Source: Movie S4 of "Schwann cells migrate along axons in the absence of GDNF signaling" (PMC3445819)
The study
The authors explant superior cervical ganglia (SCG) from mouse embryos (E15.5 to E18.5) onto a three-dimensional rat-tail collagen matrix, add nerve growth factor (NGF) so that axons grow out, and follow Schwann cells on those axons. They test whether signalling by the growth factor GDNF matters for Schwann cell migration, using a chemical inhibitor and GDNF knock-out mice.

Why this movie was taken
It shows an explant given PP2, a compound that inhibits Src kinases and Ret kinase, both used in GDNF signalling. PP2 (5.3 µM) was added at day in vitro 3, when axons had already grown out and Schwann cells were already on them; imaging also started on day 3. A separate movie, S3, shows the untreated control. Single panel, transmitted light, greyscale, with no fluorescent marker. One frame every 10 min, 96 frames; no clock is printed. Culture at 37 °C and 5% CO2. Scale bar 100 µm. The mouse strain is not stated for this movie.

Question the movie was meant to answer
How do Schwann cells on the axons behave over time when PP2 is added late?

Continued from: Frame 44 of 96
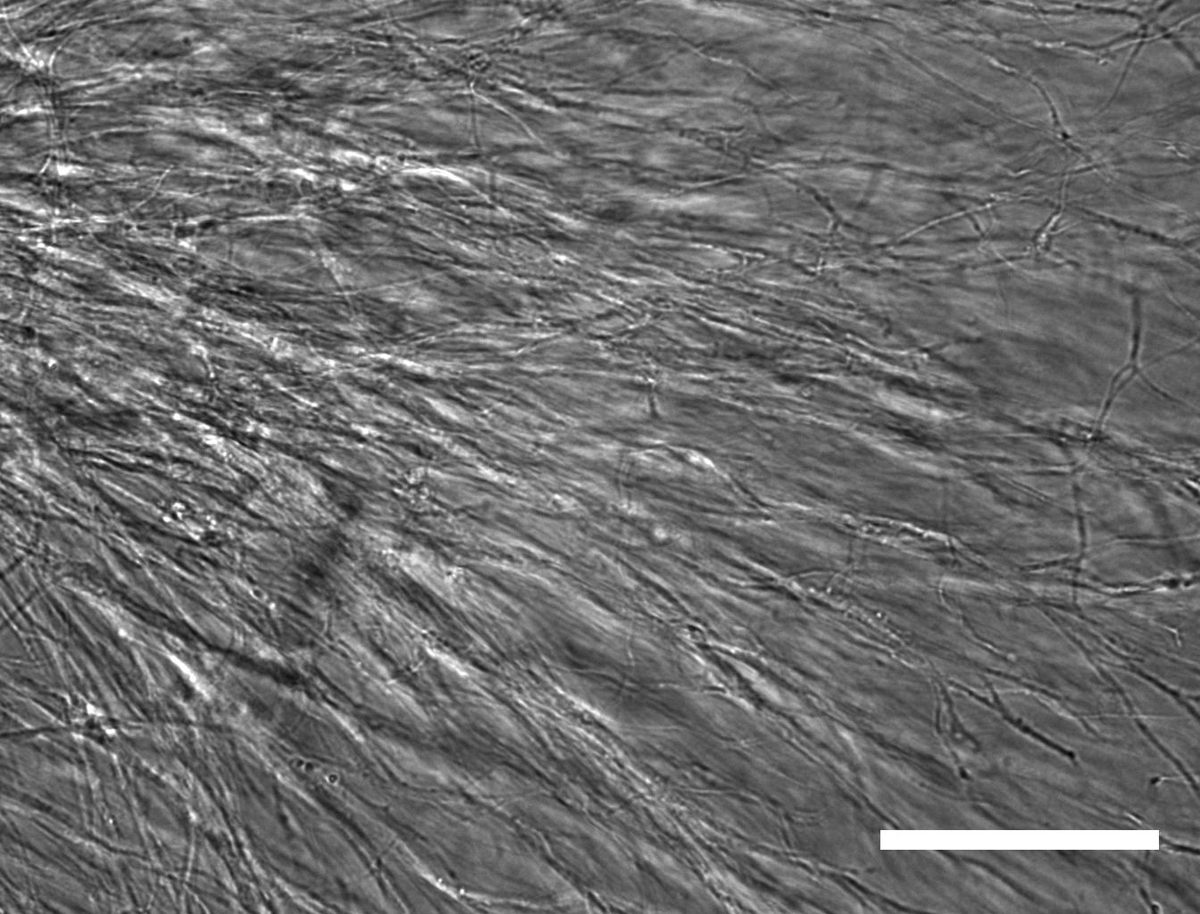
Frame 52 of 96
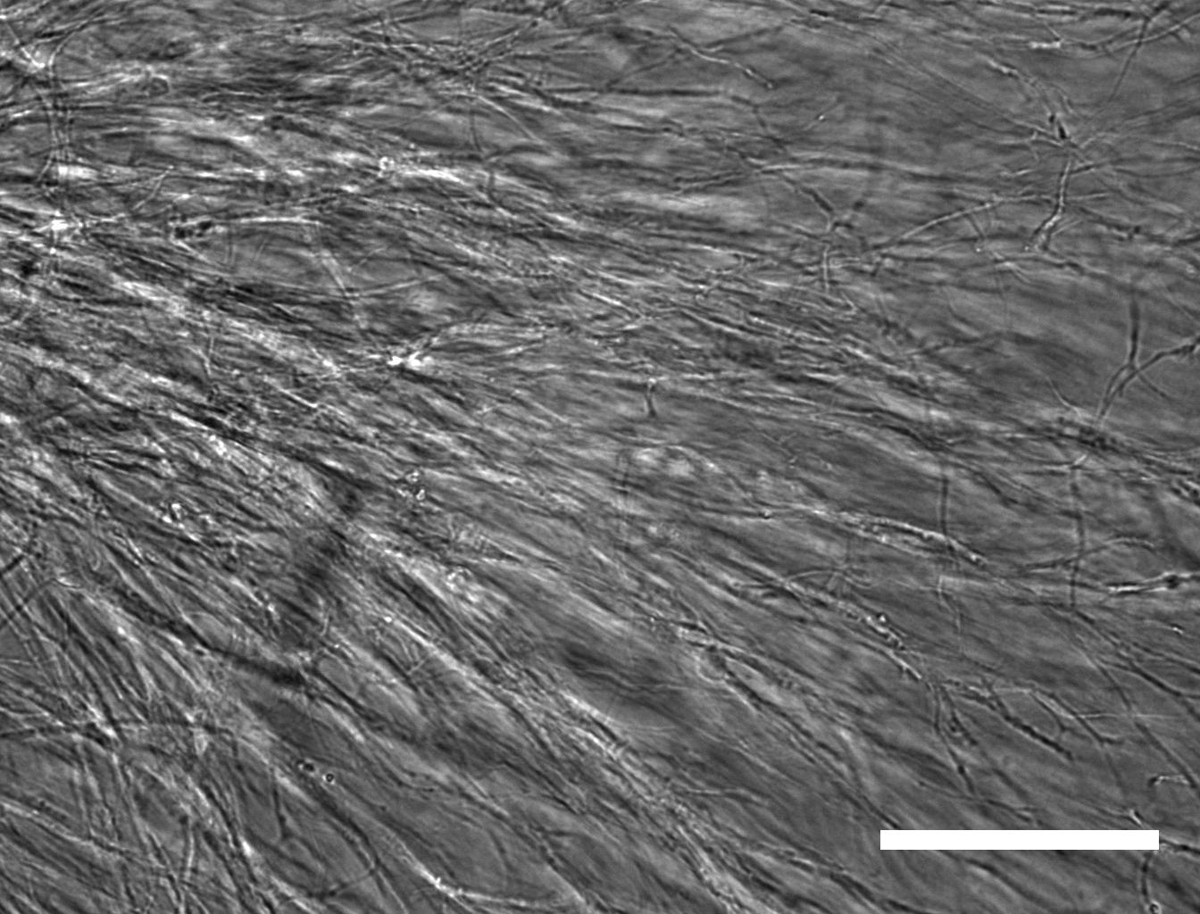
A compact, refractile body, roughly 12 µm across, moves outward among the proximal axons toward a junction where fine, fork-like fibres converge. It becomes distinct around the middle of this 80-minute interval, and its brightness shifts by nearly 20 µm along the strand (about 13 µm/h). A Schwann cell pulling its soma along the axons would look like this.

The swelling on the middle bundle also leaves its resting place. It dims there, and a broader, domed swelling emerges roughly 20 µm farther out on the same bundle. The same cell resuming its movement is the likeliest reading, although the body is faint during the step, so a second cell remains possible. Both changes argue that PP2 has not stopped migration, whatever it has done to its speed.

The two granular clusters stay in place. The first again shows fewer granules, while the second resolves into a few rounder, brighter ones, consistent with vacuoles fusing or debris condensing, though focus contributes. The main axon bundles remain continuous, so the tracks are still available.

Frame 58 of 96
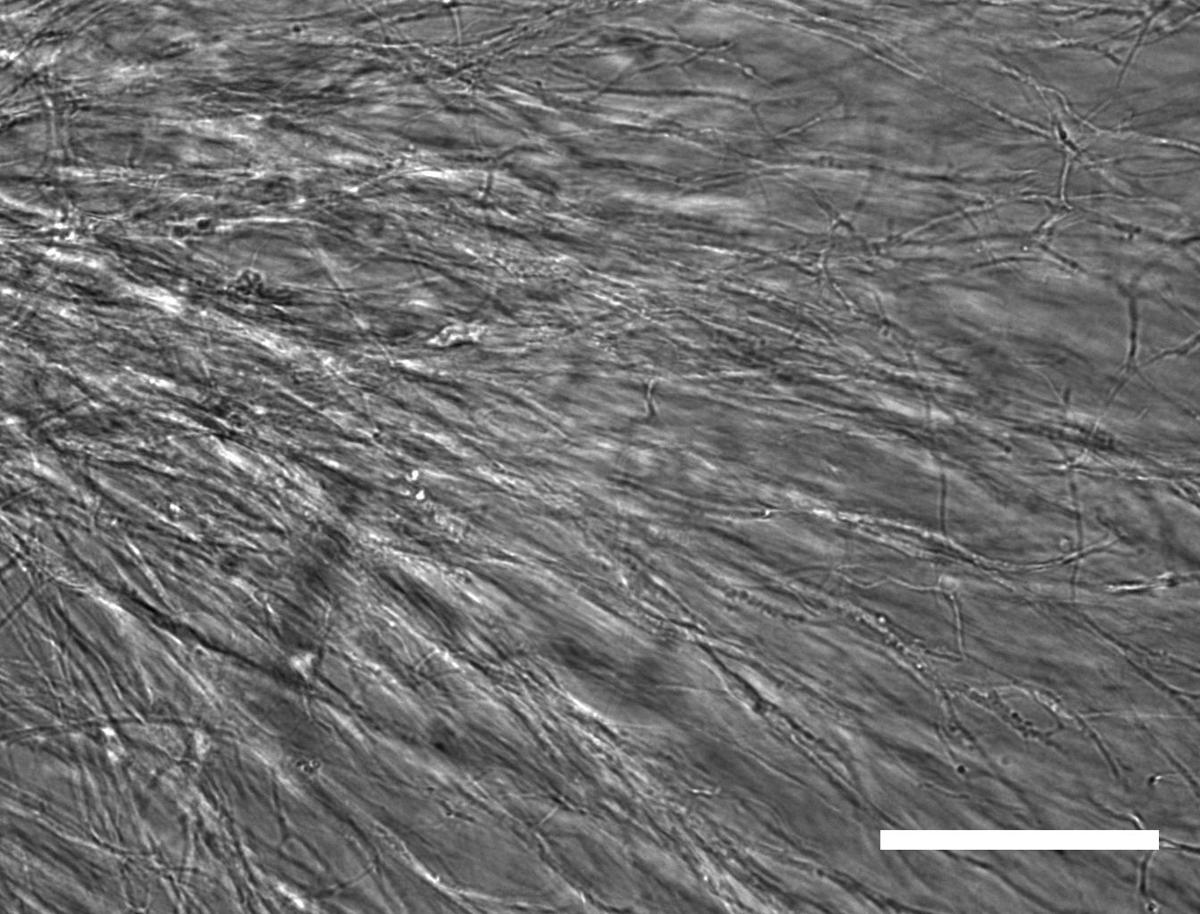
Two probable Schwann cells move outward on separate strands. Near the proximal fork, the compact body loses its brightness at the junction about midway through this hour, and an irregular, elongated body gathers on the upper strand, its centre of activity about 17 µm farther out than at the start. A Schwann cell pulling its soma into a leading process would fit. Granules already lay on that strand, so a second cell condensing there remains possible.

On the middle bundle, the domed swelling slides outward by a similar distance, close to 20 µm, flattening onto the bundle as it goes. Two cells advancing together, while the granular clusters stand still, cannot be drift or focus alone.

Among axons nearer the ganglion, a dark, granular body about 12 µm across appears only in the last 10 minutes. It could be a macrophage, or a cell rounding up, but its origin is untraced.

The two earlier clusters stay put, the first nearly without visible granules. On outer bundles, rows of round granules become clearer, perhaps vacuoles in Schwann cells or local axonal beading, though focus contributes; the main bundles remain continuous.

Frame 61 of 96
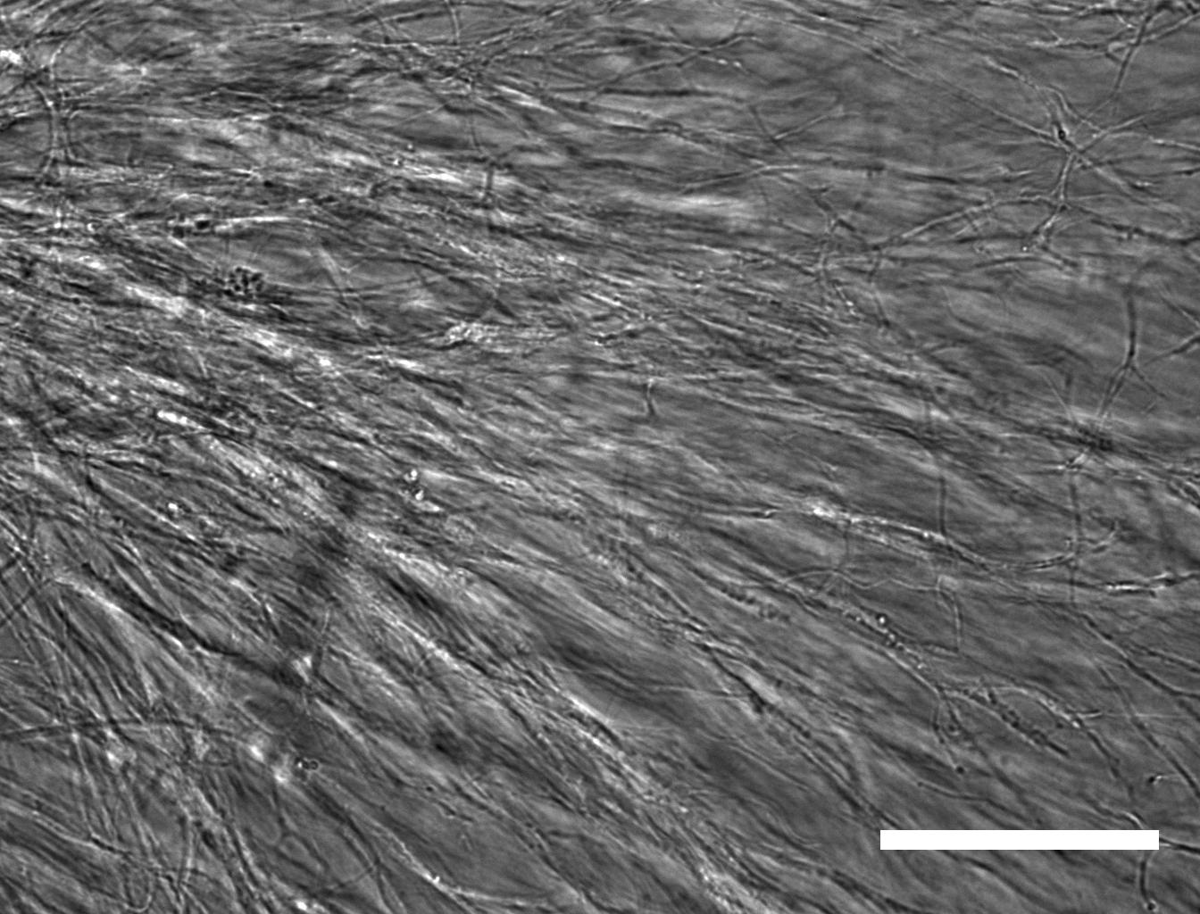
A cell among the proximal axons is packed with vesicle-like granules and is holding its place. The dark body that had just appeared near the ganglion persists through these 30 minutes and resolves into a raspberry-like cluster of round granules, roughly 15 µm across. A macrophage or Schwann cell loaded with engulfed debris, a vacuolated cell, or blebbing in early death would all fit, though refocusing sharpens the granules.

Probable Schwann cells keep advancing meanwhile. The elongated body beyond the proximal fork lies perhaps 3–5 µm farther out, with a granular strand ahead of it, and the swelling on the middle bundle gains about 9 µm. Each continues the earlier course of its track, so these small steps fit slow migration along the axons.

The first granular cluster shows granules again at its old site, so defocus probably explains their earlier loss; the second is unmoved. Outer granule rows blur but stay put, and the main axon bundles remain continuous.

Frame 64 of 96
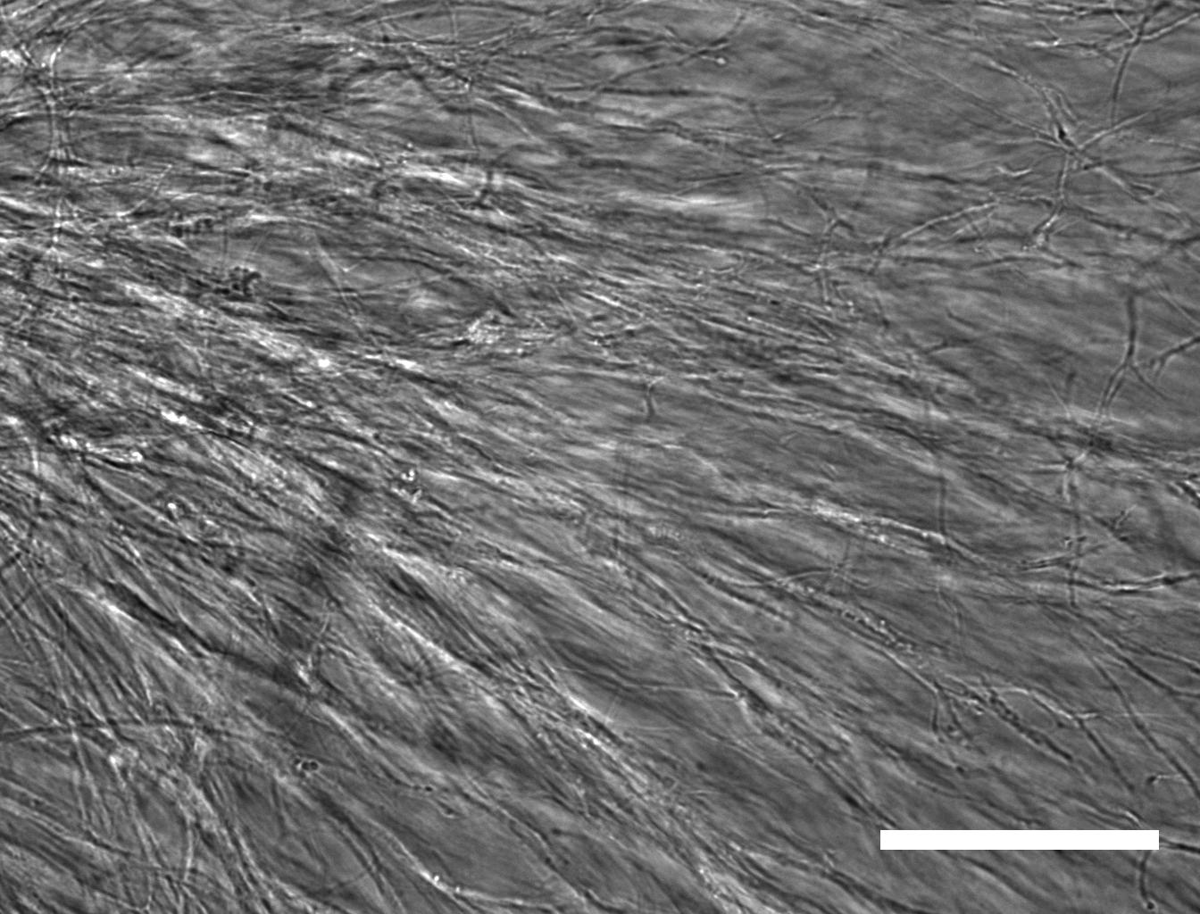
The probable Schwann cell beyond the proximal fork is still moving outward along its strand. Its soma advances in small steps across the interval, roughly 5–7 µm in 30 minutes, while neighbouring granule clusters hold still, so drift does not explain it. The body also becomes more compact as it nears the granular strand ahead, as expected if actomyosin contraction pulls the soma into a leading process. The swelling on the middle bundle gains about 5 µm over the same time. PP2 has therefore not abolished movement in either, but whether it has slowed them needs the control.

Nearer the ganglion, an elongated granular body about 30 µm long sharpens within 10 minutes and persists without clear travel. It may be a Schwann cell thickening or accumulating vesicles, or one rising into focus.

The raspberry-like cell stays put with its granules less distinct, which defocus could explain; it has not visibly broken apart. The main axon bundles remain continuous.

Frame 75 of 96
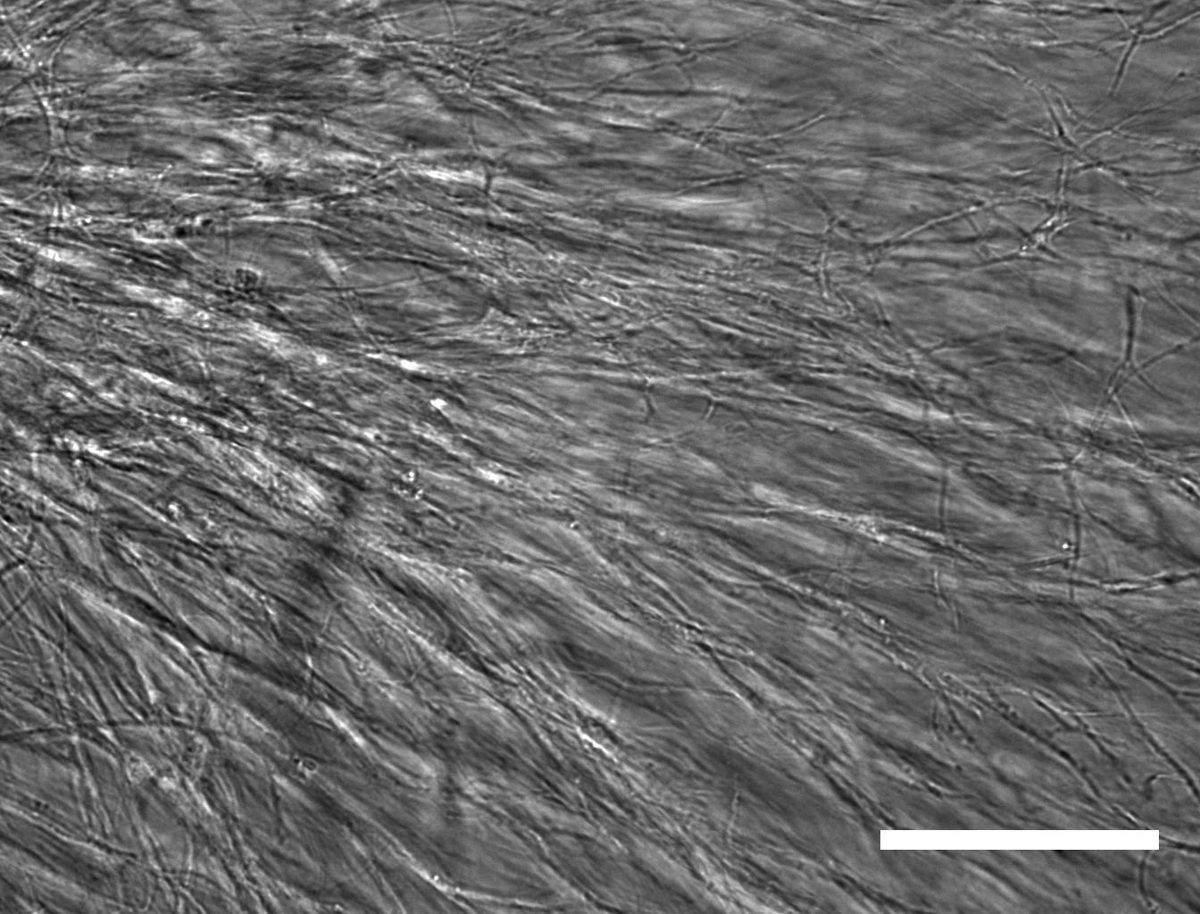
Several probable Schwann cells travel slowly outward, each at its own pace. The body on the middle bundle draws into a compact, refractile mass and slides roughly 13 µm farther out, while a second swelling becomes distinct about 35 µm behind it on the same bundle. In the lower middle fan another refractile body begins to move, gaining about 13 µm in the second half of the interval. Contraction of the soma with forward displacement argues against PP2 freezing the cytoskeleton.

Near the ganglion, a granular body becomes distinct early on a proximal bundle and later lies roughly 20 µm farther out, beside a stationary dark granule row. A cell moving along its axons is likely, although staggered refocusing could mimic part of this.

The cell beyond the proximal fork slows: its soma spreads into an arc that advances only a few micrometres, while granules extend along the strand ahead of it. A pause with the leading process extended would fit.

The raspberry-like cell persists in place, which makes rapid death unlikely and favours stable vacuoles or retained debris. The main axon bundles remain continuous.

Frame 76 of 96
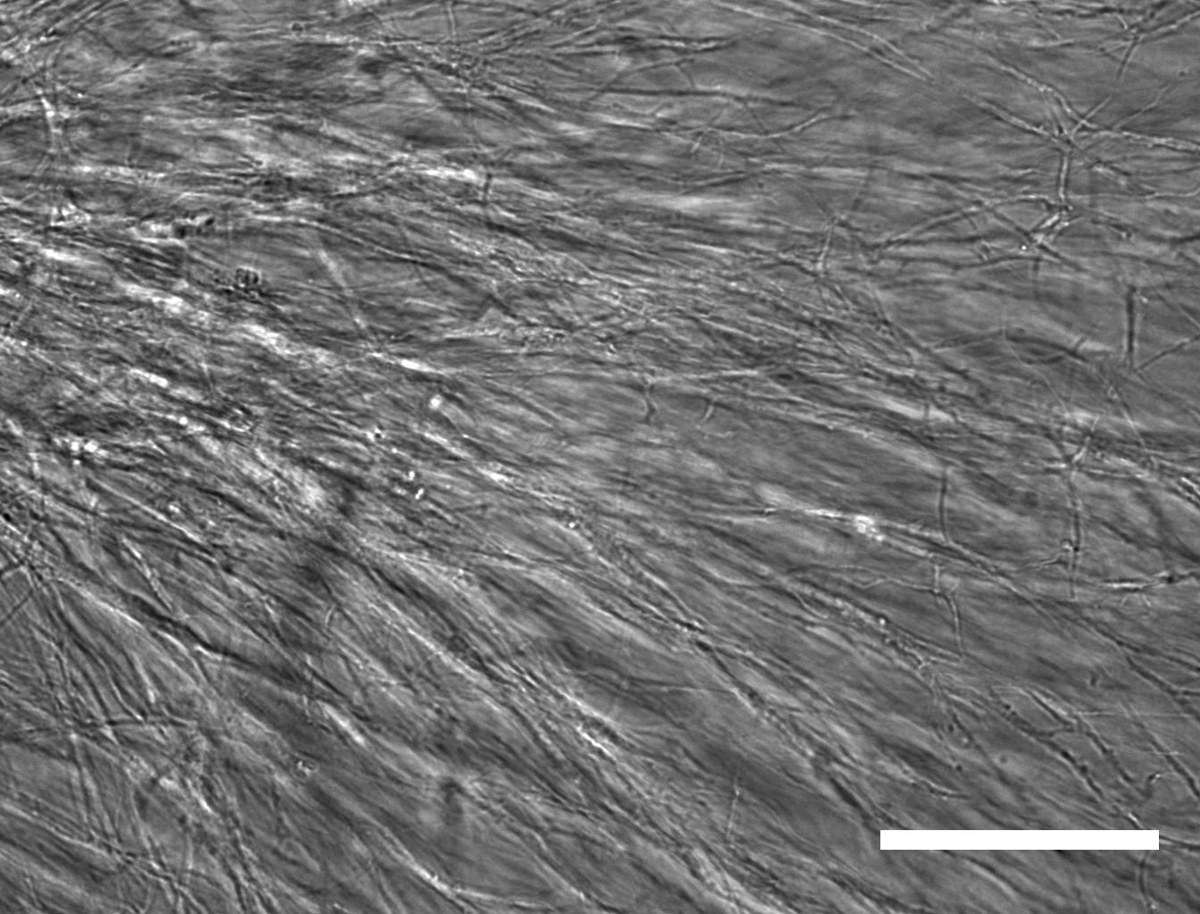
The cells along the axons largely hold their positions over these 10 minutes, with no probable Schwann cell clearly advancing. The leading body on the middle bundle looks compact and refractile again, its brightest part no farther out than before. Renewed contraction of the soma could do this, but the focal plane shifts across the whole field, so its change of shape is uncertain. At the pace these cells have kept, 10 minutes would bring only about 2 µm of travel, so a still frame pair is not evidence of arrest.

Near the ganglion, the granular body that seemed to have moved stays beside the stationary dark granule row, so any travel has paused. The raspberry-like cell also keeps its place and granular form, still favouring stable vacuoles or retained debris over rapid breakup. The second cluster resolves into fewer, sharper granules, which refocusing alone could produce.

The main axon bundles remain continuous, and the fading of some outer fibres while others sharpen fits the focus change rather than retraction or growth.

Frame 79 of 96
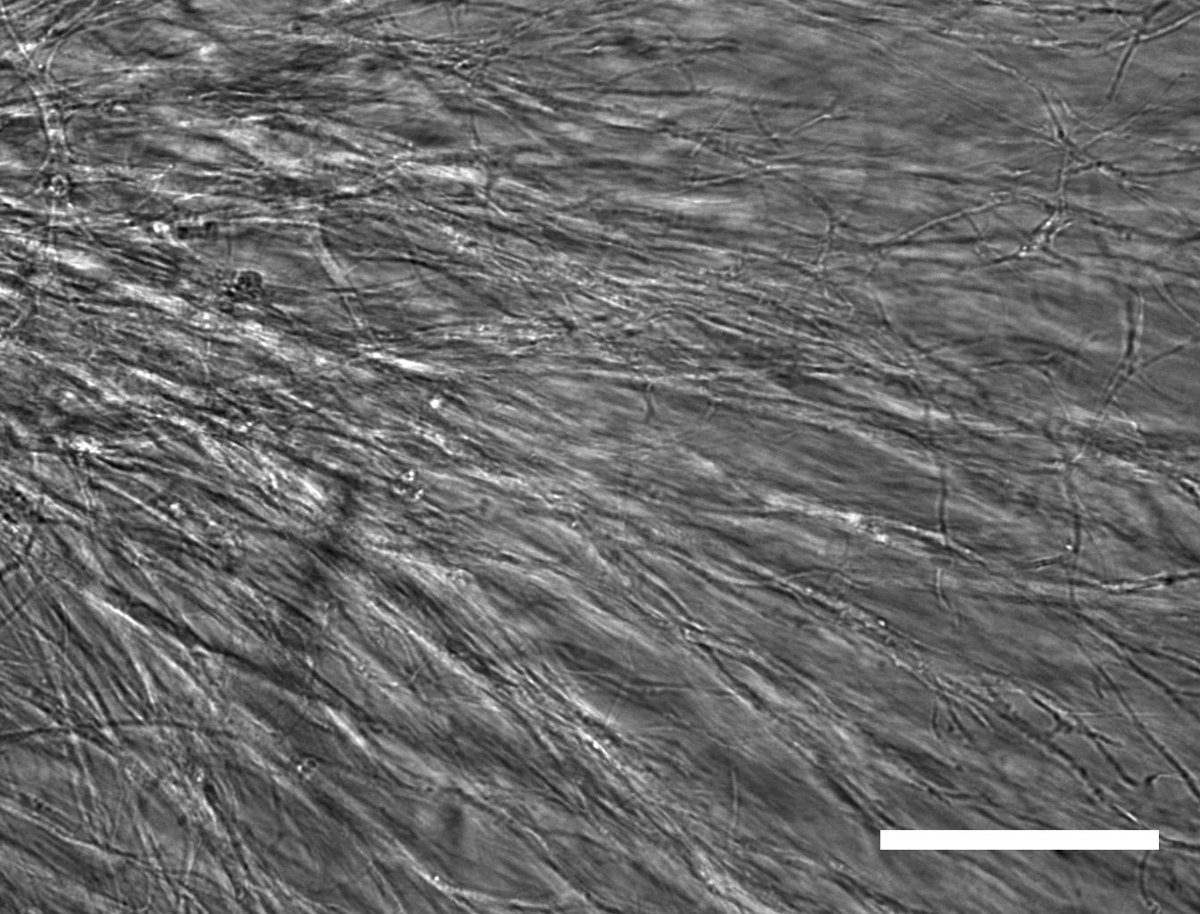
Some cells near the ganglion appear to contract or become more vesicular, without travelling. The granular body beside the dark granule row is a short bright streak for the first 10 minutes, then condenses into a refractile spot about 5 µm across that persists. Contraction of the soma or vesicle fusion would fit, but focus shifts at that same step. In the last 10 minutes, a ring about 8 µm across with a central dot appears on a nearby strand crossing the fan. It could be a rounding cell or a vacuole; an angular granular patch roughly 10 µm away had just faded, but I cannot link them.

The raspberry-like cell and second cluster keep their places, although the second now looks more like a ring of granules. On the middle bundle, the leading body stops and its bright part slips back by about 3 µm, splitting into two spots, while the swelling behind it edges outward by a similar amount. A small body in the lower middle fan gains about 6 µm, so cells pause, reverse or advance individually. The main axon bundles remain continuous, and none of this can yet be tied to PP2.

